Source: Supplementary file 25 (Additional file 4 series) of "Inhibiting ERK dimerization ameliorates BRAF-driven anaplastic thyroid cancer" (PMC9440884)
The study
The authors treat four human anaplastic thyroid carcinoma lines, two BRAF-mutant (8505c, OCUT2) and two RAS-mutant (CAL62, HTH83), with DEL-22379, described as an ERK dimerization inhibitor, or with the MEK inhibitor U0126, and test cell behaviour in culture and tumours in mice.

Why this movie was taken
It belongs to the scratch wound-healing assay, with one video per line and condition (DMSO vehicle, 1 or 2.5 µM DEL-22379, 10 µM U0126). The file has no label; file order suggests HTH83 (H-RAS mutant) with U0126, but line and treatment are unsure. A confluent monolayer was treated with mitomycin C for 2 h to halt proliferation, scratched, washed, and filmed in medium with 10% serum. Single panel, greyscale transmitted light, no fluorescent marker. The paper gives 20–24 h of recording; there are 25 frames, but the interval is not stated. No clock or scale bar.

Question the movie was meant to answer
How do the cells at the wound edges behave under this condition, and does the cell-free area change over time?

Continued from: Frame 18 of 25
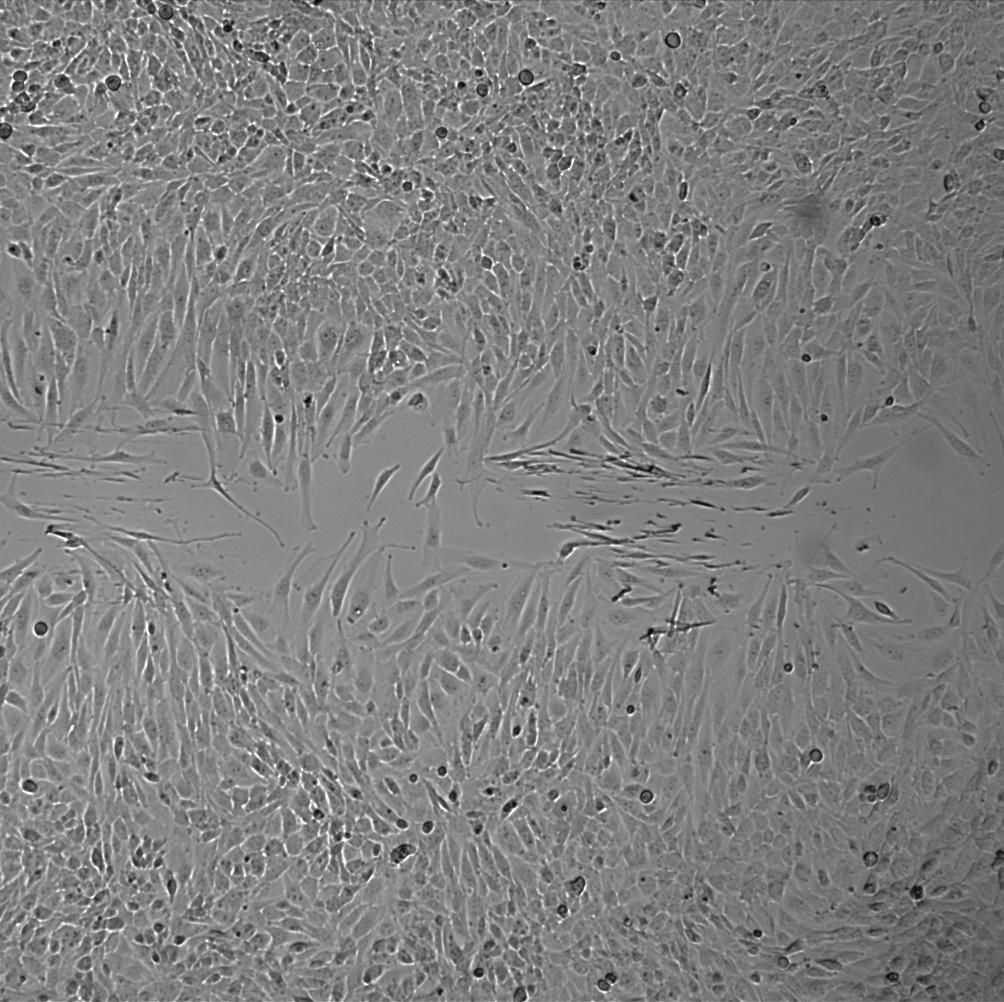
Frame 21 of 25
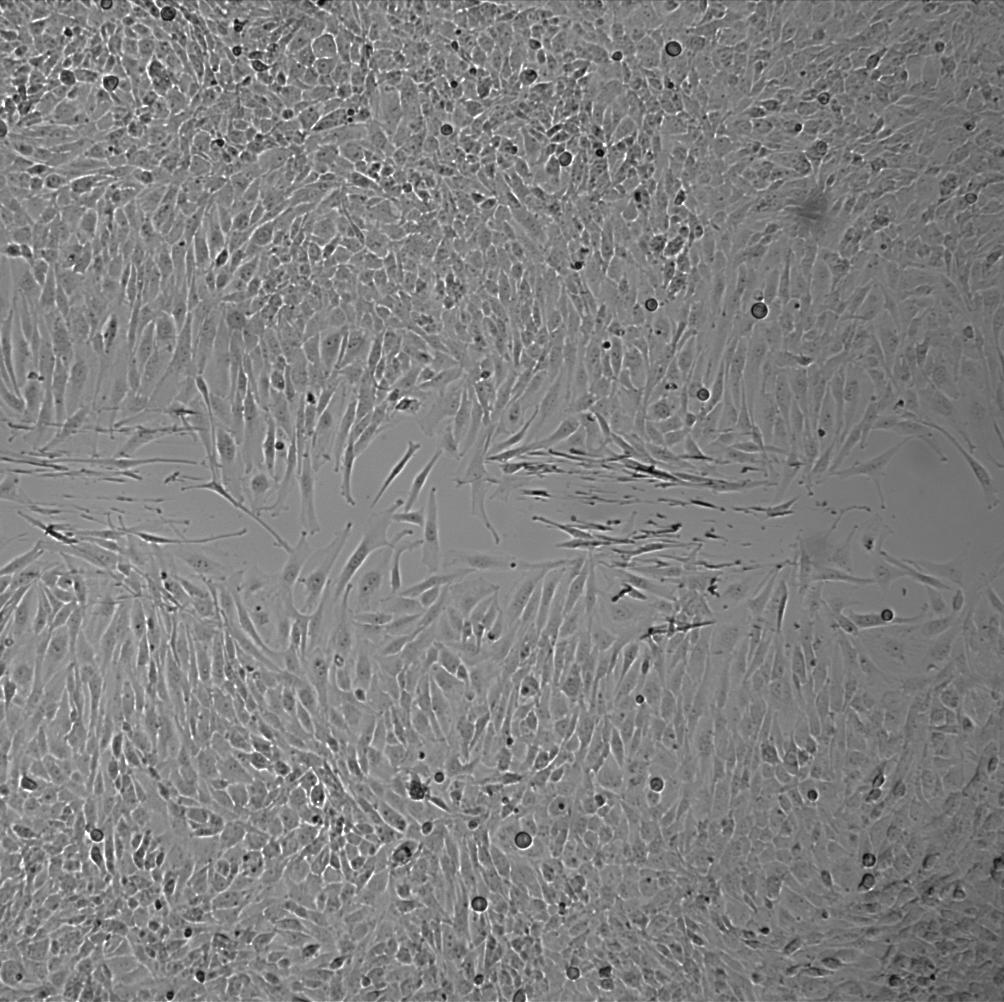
The fronts have begun to make contact through individual cells, although pockets of the gap stay open and the sheet edges gain little ground; about a quarter of the remaining bare area is lost, largely to cells spreading within it. The long process of the upper-sheet leader barely lengthens; lower-edge cells spread up to its tip and now appear to touch it. Nearby, a lower-edge leader pushes out a broad lamella. The small upper-edge cell has slid down beside the slim lone cell and sends a process toward that lamella, while its rear lies near the tail of the straight upper-edge spindle, nearly completing a chain. The compact companion stretches its own tail down to the same lamella. In other cells, contact often suppresses Rac-driven protrusion locally; whether these cells stop or adhere is unclear.

The cell bunched on a streak has stretched along it again, supporting contact guidance. The sphere a few rows behind the lower front pinched into two lobes and respread as two neighbouring cells within about two frames, a convincing division despite mitomycin C. Deep in the lower sheet, two larger cells round up and stay round without visibly dividing, suggesting mitotic delay or damage. A newly dark, lumpy body nearby resembles apoptosis, possibly from mitomycin C. If this is U0126, cells still spread and repolarise late in the assay.

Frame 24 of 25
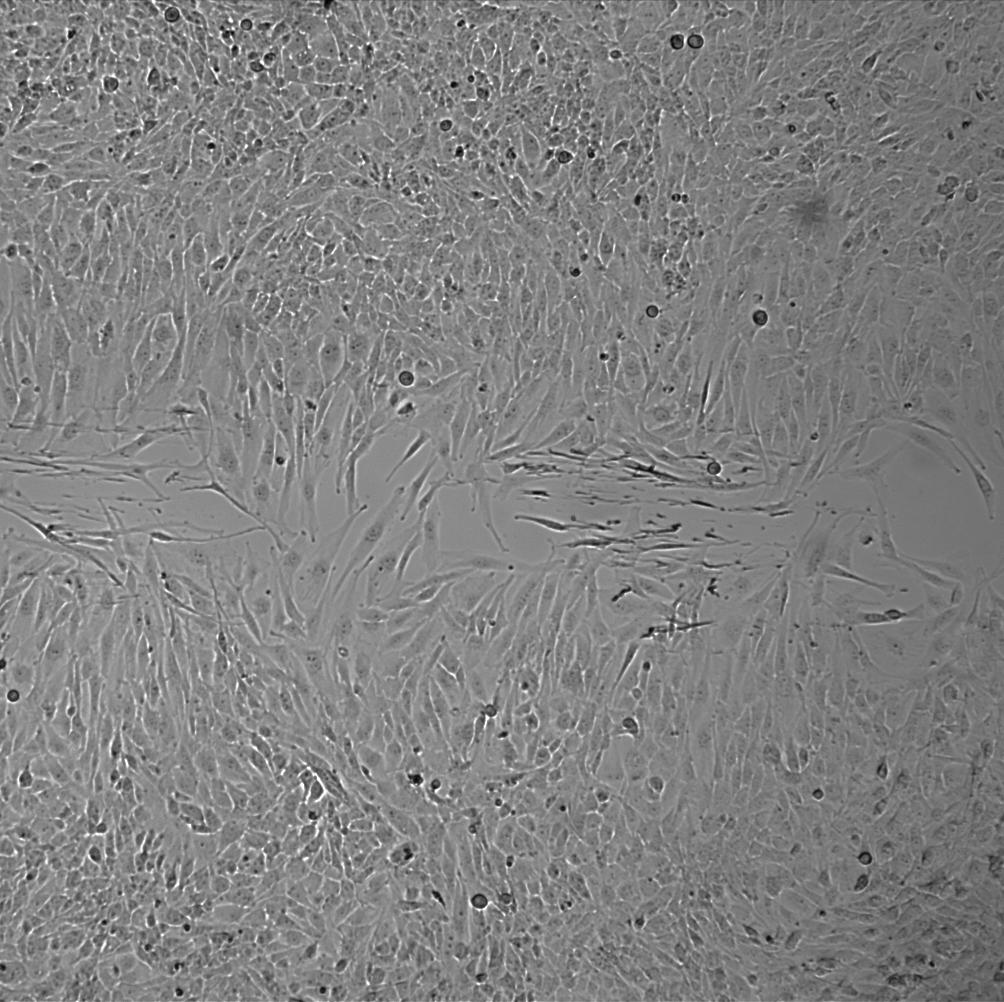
The two sheets are now becoming linked through living bridges, while the margins advance little and the wound stays open in separate pockets. The straight spindle from the upper edge hardly moves; the compact companion pulls up its tail and draws closer to the upper margin. The lower-edge leader that had spread a lamella brings its body up behind it. The small cell that had come down from the upper edge turns back and elongates upward beside the slim cell, until the chain appears to reach the upper sheet. Farther along, beyond the streaks, a branched upper-edge cell's long process now appears to meet a cell from the opposite side. Contact may locally suppress Rac-driven protrusion, but these tips neither retract nor visibly merge, so stable junctions are unproven.

Behind the fronts, one of the two large round cells flattened within a frame, so the earlier suggestion of arrest holds at most for the other. Elsewhere in the lower sheet, a cell rounded up, became a pair of smaller round cells one frame later and began to respread, probably another division escaping mitomycin C. Deep in the upper sheet, a second large cell appeared beside a round one; both are at least as big as the first was alone, so this looks like two neighbours rounding rather than daughters. The lumpy body shrank into a dark remnant, supporting apoptosis. If this is U0126, bridging persists under MEK inhibition.

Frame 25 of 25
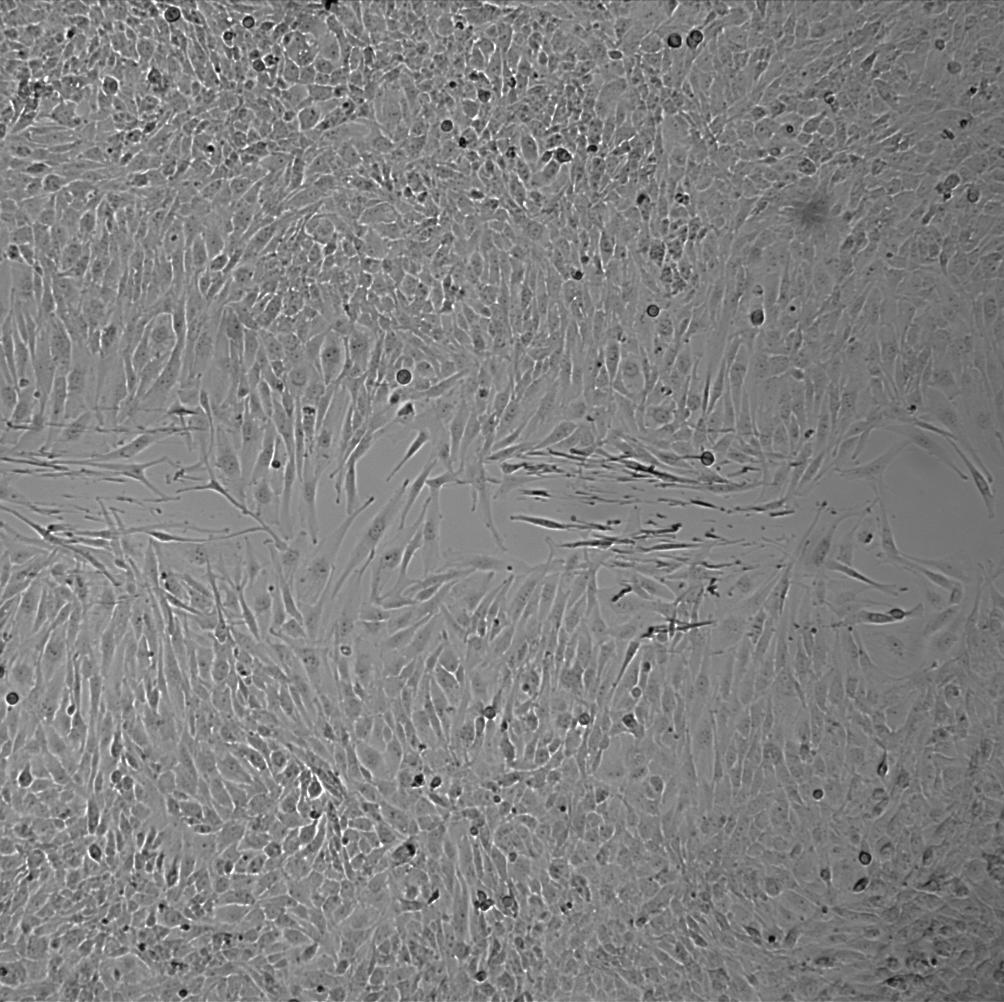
The wound ends the recording narrowed and crossed by living bridges but not sealed: the sheet edges barely move in this interval, while a few cells still remodel locally. In the central chain, the small angular cell draws its body up along its thin link toward the upper sheet and shortens, probably as myosin pulls against an adhesion ahead while the rear releases. The upper-sheet leader's long process stays put, and the straight spindle from the upper edge hardly moves.

Deep in the lower sheet, the large cell that had stayed round has become lumpy, which could be early respreading or apoptotic blebbing. The two large round cells in the upper sheet have not flattened and one now looks lobed; their size still argues against their being daughters of one cell.

Overall, migration from both edges left only about a tenth of the original bare area, fast at first and then slower from about the middle of the movie, as cells scattered and turned along the streaks. If this is U0126, MEK inhibition did not abolish motility; only a vehicle control of known identity could show whether it slowed it.

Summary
A scratch frees the edge cells of a thyroid carcinoma monolayer, which polarise and crawl in; similar migration in other cells uses Rac-driven actin protrusion, integrin traction and myosin-driven rear release. The margins start blunt with rounded cells (frame 1). Edge cells spread thin lamellae by frame 2, and cell bodies follow by frame 4. By frame 6 the gap has lost roughly 40% of its bare area, and by frame 12 about two-thirds, as cells many rows deep elongate toward the wound. Cohesion is weak: from frame 6 onward single cells detach, pause, reverse and sometimes rejoin. After frame 12 the fronts cover only about half as much ground per frame, and later less, while individual cells turn along the scratch streaks or cross the gap. Apparent bridges link the sheets by frames 21–24, but open pockets, about a tenth of the original bare area, remain at frame 25. The few apparent divisions seen all lie behind the front, so migration and spreading probably explain most closure. The interval is unstated; 20–24 h over 25 frames would mean about an hour per frame.

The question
The movie answers the descriptive question clearly. Cells at both edges spread, migrate and partly scatter, and the cell-free area shrinks by roughly nine-tenths without fully closing. Frames 1, 6 and 12 show the fast phase; frames 15–25 show slowing, bridging and the remaining pockets. The estimate is approximate, because faint lamellae and streaks blur the edge. The movie only partly answers the question about the condition: line and treatment are unsure, and there is no readout of ERK activity. The three preceding videos look like the same line and differ widely: one keeps about a tenth of its gap, one about half, and one closes completely. If the first of these is the vehicle, as file order suggests, this wound covered about the same area as it did. That is one unlabelled well each, so it is only a hint. If this is HTH83 with U0126, these cells stay motile under MEK inhibition, but the movie cannot show whether closure was slowed or whether MEK was fully blocked.

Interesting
First, cells reaching the streaks often lie and stretch along them (frames 12–25), suggesting contact guidance that diverts movement from closure. I am moderately confident of the alignment, less so of the diversion, because the pocket beyond the streaks is the one that stays most open. Comparing scratches with barrier-insert gaps or grooved plastic would test it.

Second, cells leave either margin, reverse and reattach (frames 6–25): a slim cell from the lower sheet crept out, came back and stretched out again, while a small upper-edge cell slid down beside it and later drew back up. This suggests weak junctions and polarity set cell by cell. I am confident of the behaviour, not the mechanism. Tracking sparsely labelled cells with a Rac biosensor and cadherin imaging, with and without MEK inhibition, would test it.

Third, some cells appear to divide despite mitomycin C: one with a plate-like bar between frames 11 and 12, one a few rows behind the lower front at frames 18–20, and one at frames 22–24. Others round up and stay round or flatten again, and one lumpy body shrinks away after frame 21. Some cells may escape the block while others stall or die from damage. I am fairly confident of a few divisions, less so of arrest or death. A histone reporter, EdU labelling and a caspase-3 sensor would separate division, arrest and apoptosis.

